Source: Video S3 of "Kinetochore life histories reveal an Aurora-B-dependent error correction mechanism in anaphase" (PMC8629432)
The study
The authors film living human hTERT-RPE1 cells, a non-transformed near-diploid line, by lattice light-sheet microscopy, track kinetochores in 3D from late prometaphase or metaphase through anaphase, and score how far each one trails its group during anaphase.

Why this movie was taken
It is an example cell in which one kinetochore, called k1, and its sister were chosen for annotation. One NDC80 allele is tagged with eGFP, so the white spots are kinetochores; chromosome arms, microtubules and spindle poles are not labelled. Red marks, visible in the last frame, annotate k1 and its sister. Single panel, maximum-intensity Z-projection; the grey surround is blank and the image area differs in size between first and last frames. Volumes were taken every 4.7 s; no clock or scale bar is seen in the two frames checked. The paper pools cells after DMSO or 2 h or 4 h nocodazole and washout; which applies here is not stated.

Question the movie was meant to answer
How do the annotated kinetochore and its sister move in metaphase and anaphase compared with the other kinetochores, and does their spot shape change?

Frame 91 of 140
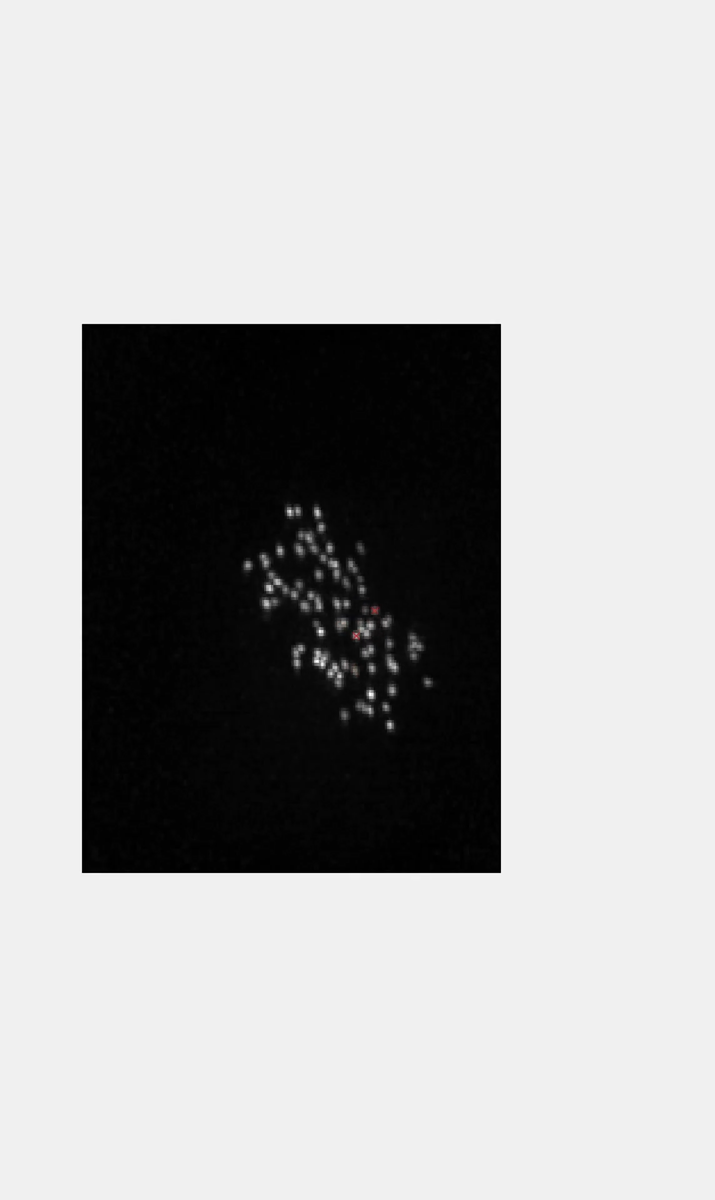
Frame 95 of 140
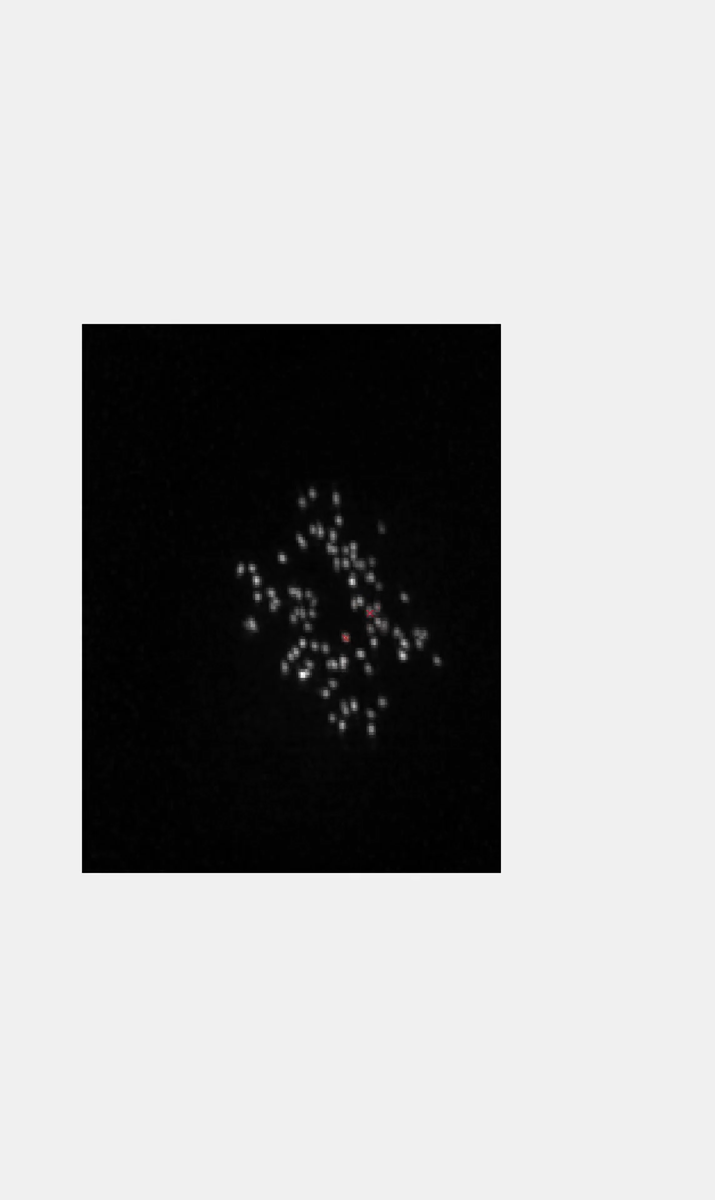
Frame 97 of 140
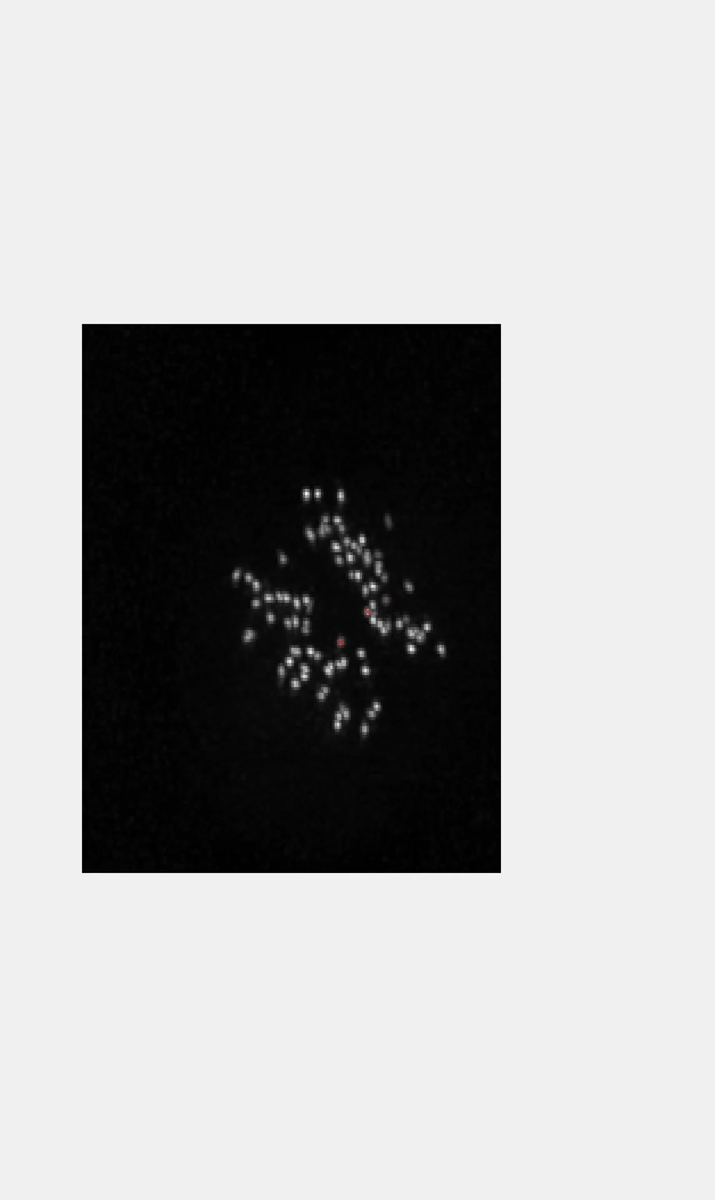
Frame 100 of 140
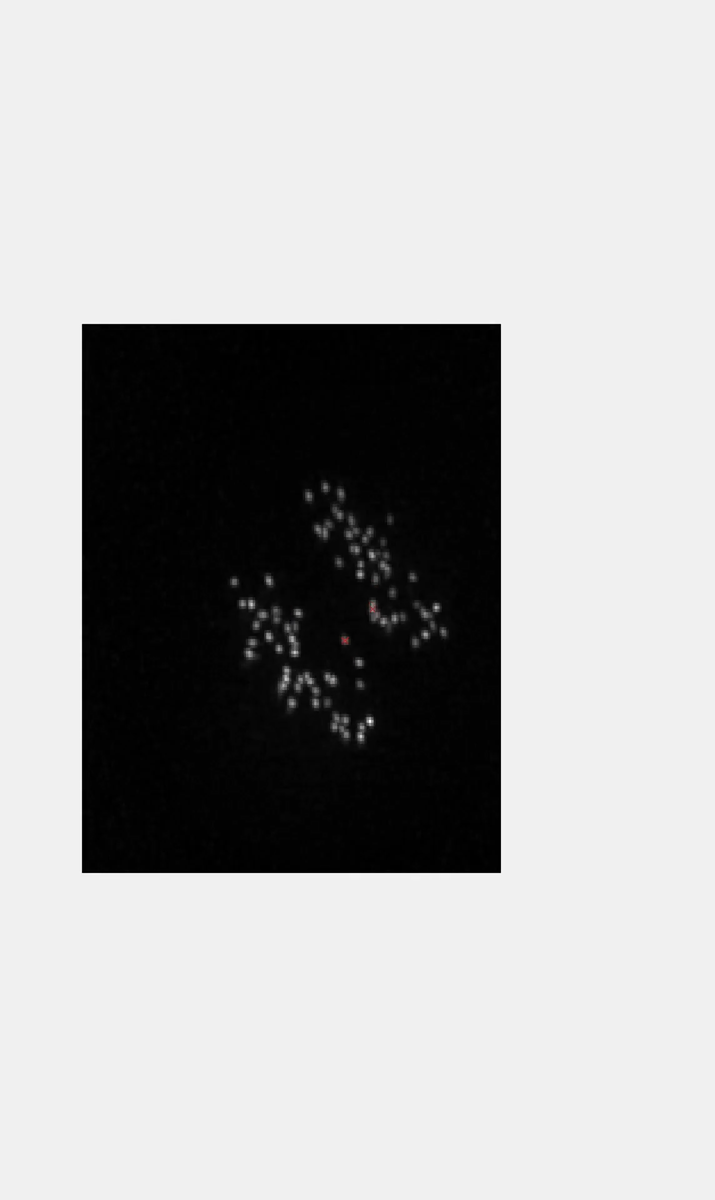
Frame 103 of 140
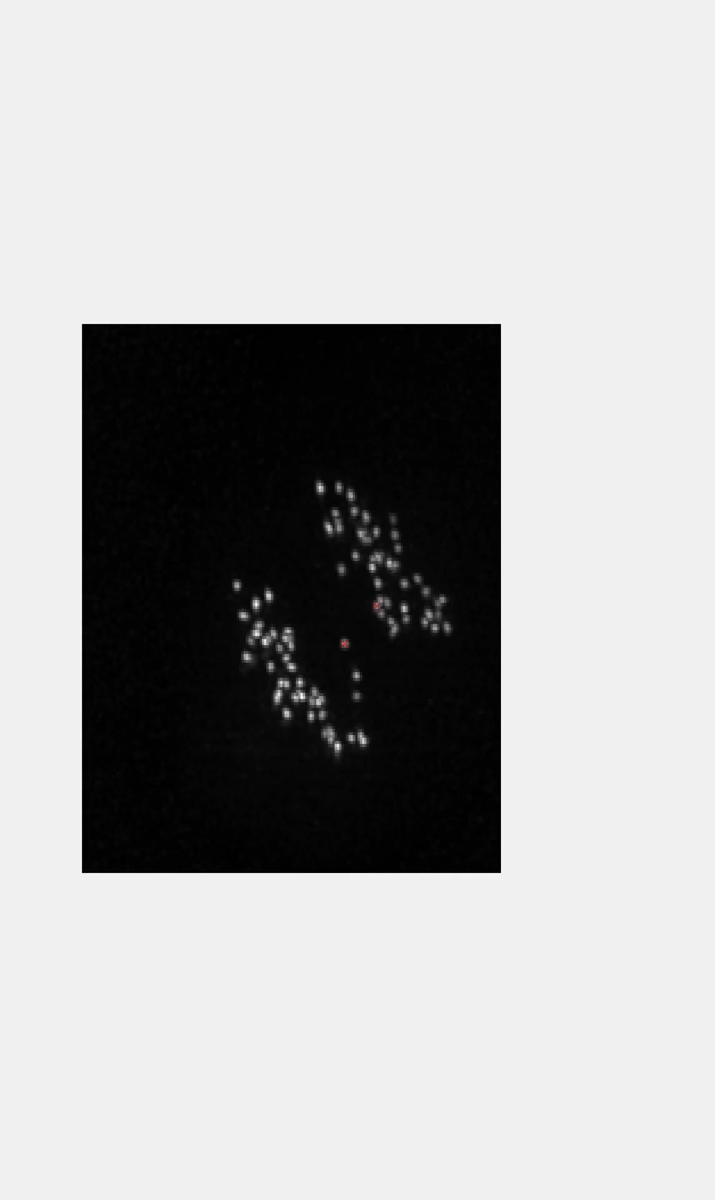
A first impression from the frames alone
Slow creep, then abrupt release: both marked sisters speed up together. Seen: the pair's projected spacing creeps up slowly from about frame 88 to 107, roughly doubling in about 90 s while neighbours part much further. It then widens several-fold faster (frames 108-111) and stays fast to frame 115. Both sisters contribute by similar amounts, and both outpace their own groups after the switch. Known: cohesin loss normally frees sisters abruptly, and a merotelic kinetochore mainly delays itself. Inference: slow stretching followed by shared, near-simultaneous acceleration looks like a compliant link between the sisters (catenated DNA, entangled arms or leftover cohesin) that yields. Pure merotely of the inner sister does not obviously predict the outer sister's delay. Some laggards in this dataset might therefore be linkage-limited rather than attachment-limited.

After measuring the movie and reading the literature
Lagging sisters slow together, then separate fast together
In one dividing human cell, a late chromosome pair stayed close together for about a minute and a half while most others moved apart, then both halves sped up towards opposite poles within about five seconds of each other; what held them, if anything, cannot be seen.

The linkage idea was not testable here: DNA, cohesin and microtubules are unlabelled, and shared release was not seen in either other marked pair (0 of 2). What follows concerns one pair.

In this cell most sister kinetochores part at about frame 86, the paper's time zero (inferred from Fig 4F labels). The marked pair does not. Its spacing grows from 28 to 62 display pixels between frames 88 and 107, while frames 97-107 alone take the two groups from 94 to 167 apart. The pair then opens about six times faster. A broken-line fit puts the bend at frame 107.25 (106.75-107.75); the sisters bend at 106.25 and 107.75, or 107.25 and 108.0 without the last, crowded frames. Both lags peak in frame 108. The spots then rank second and third of 49 in speed, while their groups do not speed up. The first reader saw this correctly.

It is not a projection effect. Figure 4E plots the same pair in 3D: both tracks stall, both turn outward near 100 s, and both laziness curves peak near 110 s and fall together. The behaviour is thus already in the paper's plot; the passages I read call k1 only a transient laggard that is corrected.

The cause is inference. Late disjoining of this chromosome through a leftover link is my leading reading (about 40%): release is nearly simultaneous and k1 is unstretched. Attachment error at both sisters, or at k1 with linked arms, is almost as likely (about 38%), and the literature on RPE1 laggards favours merotely.

Several measurements weaken linkage. Before release the sisters jiggle together (r=0.70), reached by 3.8% of opposite-group pairs but by 8.6% of laterally matched ones, so this is not significant against the fairer control. The sister is slightly ahead of its group at about 25 s and falls behind later. An unmarked upper-group spot stalls at the same distance from the equator, and one unmarked lower track changes speed as much as k1, unless mislinked. In Video S4 both sisters lag but peak about 94 s apart; in Video S2 only one lags.

Residual cohesion that resists and then yields is known in budding yeast, and altered cohesin disturbs separation in HeLa cells. What remains new is the measured shared change-point in one human pair, and a question: how often do laggards release jointly? The authors' existing 3D tracks could count this; showing a link needs new bridge imaging.

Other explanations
1. Attachment error at both sisters, or at k1 with arms still linked, corrected in anaphase (the paper's frame): about 38%. For: the paper's Aurora B work; most laggards in RPE1 after monastrol release are merotelic; in mmc5 a stretched K2 and its sister both lag and recover separately. Against: two independent corrections within about 5 s need coincidence; k1 unstretched. Untested here.
2. Merotely of k1 alone with a free sister: about 10%. Does not explain the sister's 50 px lag; mmc3 shows the expected picture, partner on time.
3. Chance overlap of two slow but normally attached kinetochores, or trapping, or the reversal state in the paper's model: about 10%. For: other spots in this cell also stall.
4. Artefact: about 2%. Depth motion is excluded by the 3D tracks in Fig 4E; marker swap for 104-110; repeated frames, drift and group acceleration.

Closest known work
Nearest: PMC8629432 (opened; Figs 2 and 4 viewed): the same pair, plotted in Fig 4E. New here: only the change-point numbers, the remark that release is shared, and the linkage question.
PMC8668953 (opened): commentary; no joint release.
PMC2938479 (opened in passages): budding yeast; residual cohesion after anaphase onset resists separation, with arm stretching then recoiling. Same idea of a yielding link; differs in organism and marked loci.
PMC1820851 (opened in passages): HeLa; Rad21 loss gives asynchronous anaphase, non-cleavable Rad21 blocks arms but not centromeres. Perturbed, pairs not tracked.
PMC5966435 (opened in passages): RPE1; 1-2% of laggards after monastrol release are non-disjoined, the rest merotelic. Favours the rival as prior.
PMC7405647 (abstract only): crane-fly tethers coordinate speeds of separating partners.
PMC4686863, PMC3338505 (abstracts only): DNA threads, PICH/BLM and topoisomerase II in disjunction.

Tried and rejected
Raw image-frame step correlation (r=-0.75 in poleward sign) contains cell drift; replaced by the drift-corrected value with an opposite-group null. After release the raw step correlation is only -0.17. The two-group split failed at frame 96, so fits start at 97. A backward track of the sister from frame 115 lost identity, so fits were repeated to frame 112; other tracks in a check may carry the same error. Early frames of the mmc5 and mmc3 measurements (before about 98 and 68) are unreliable. 'Linkage-limited laggards in this dataset' as a class was rejected as untested.

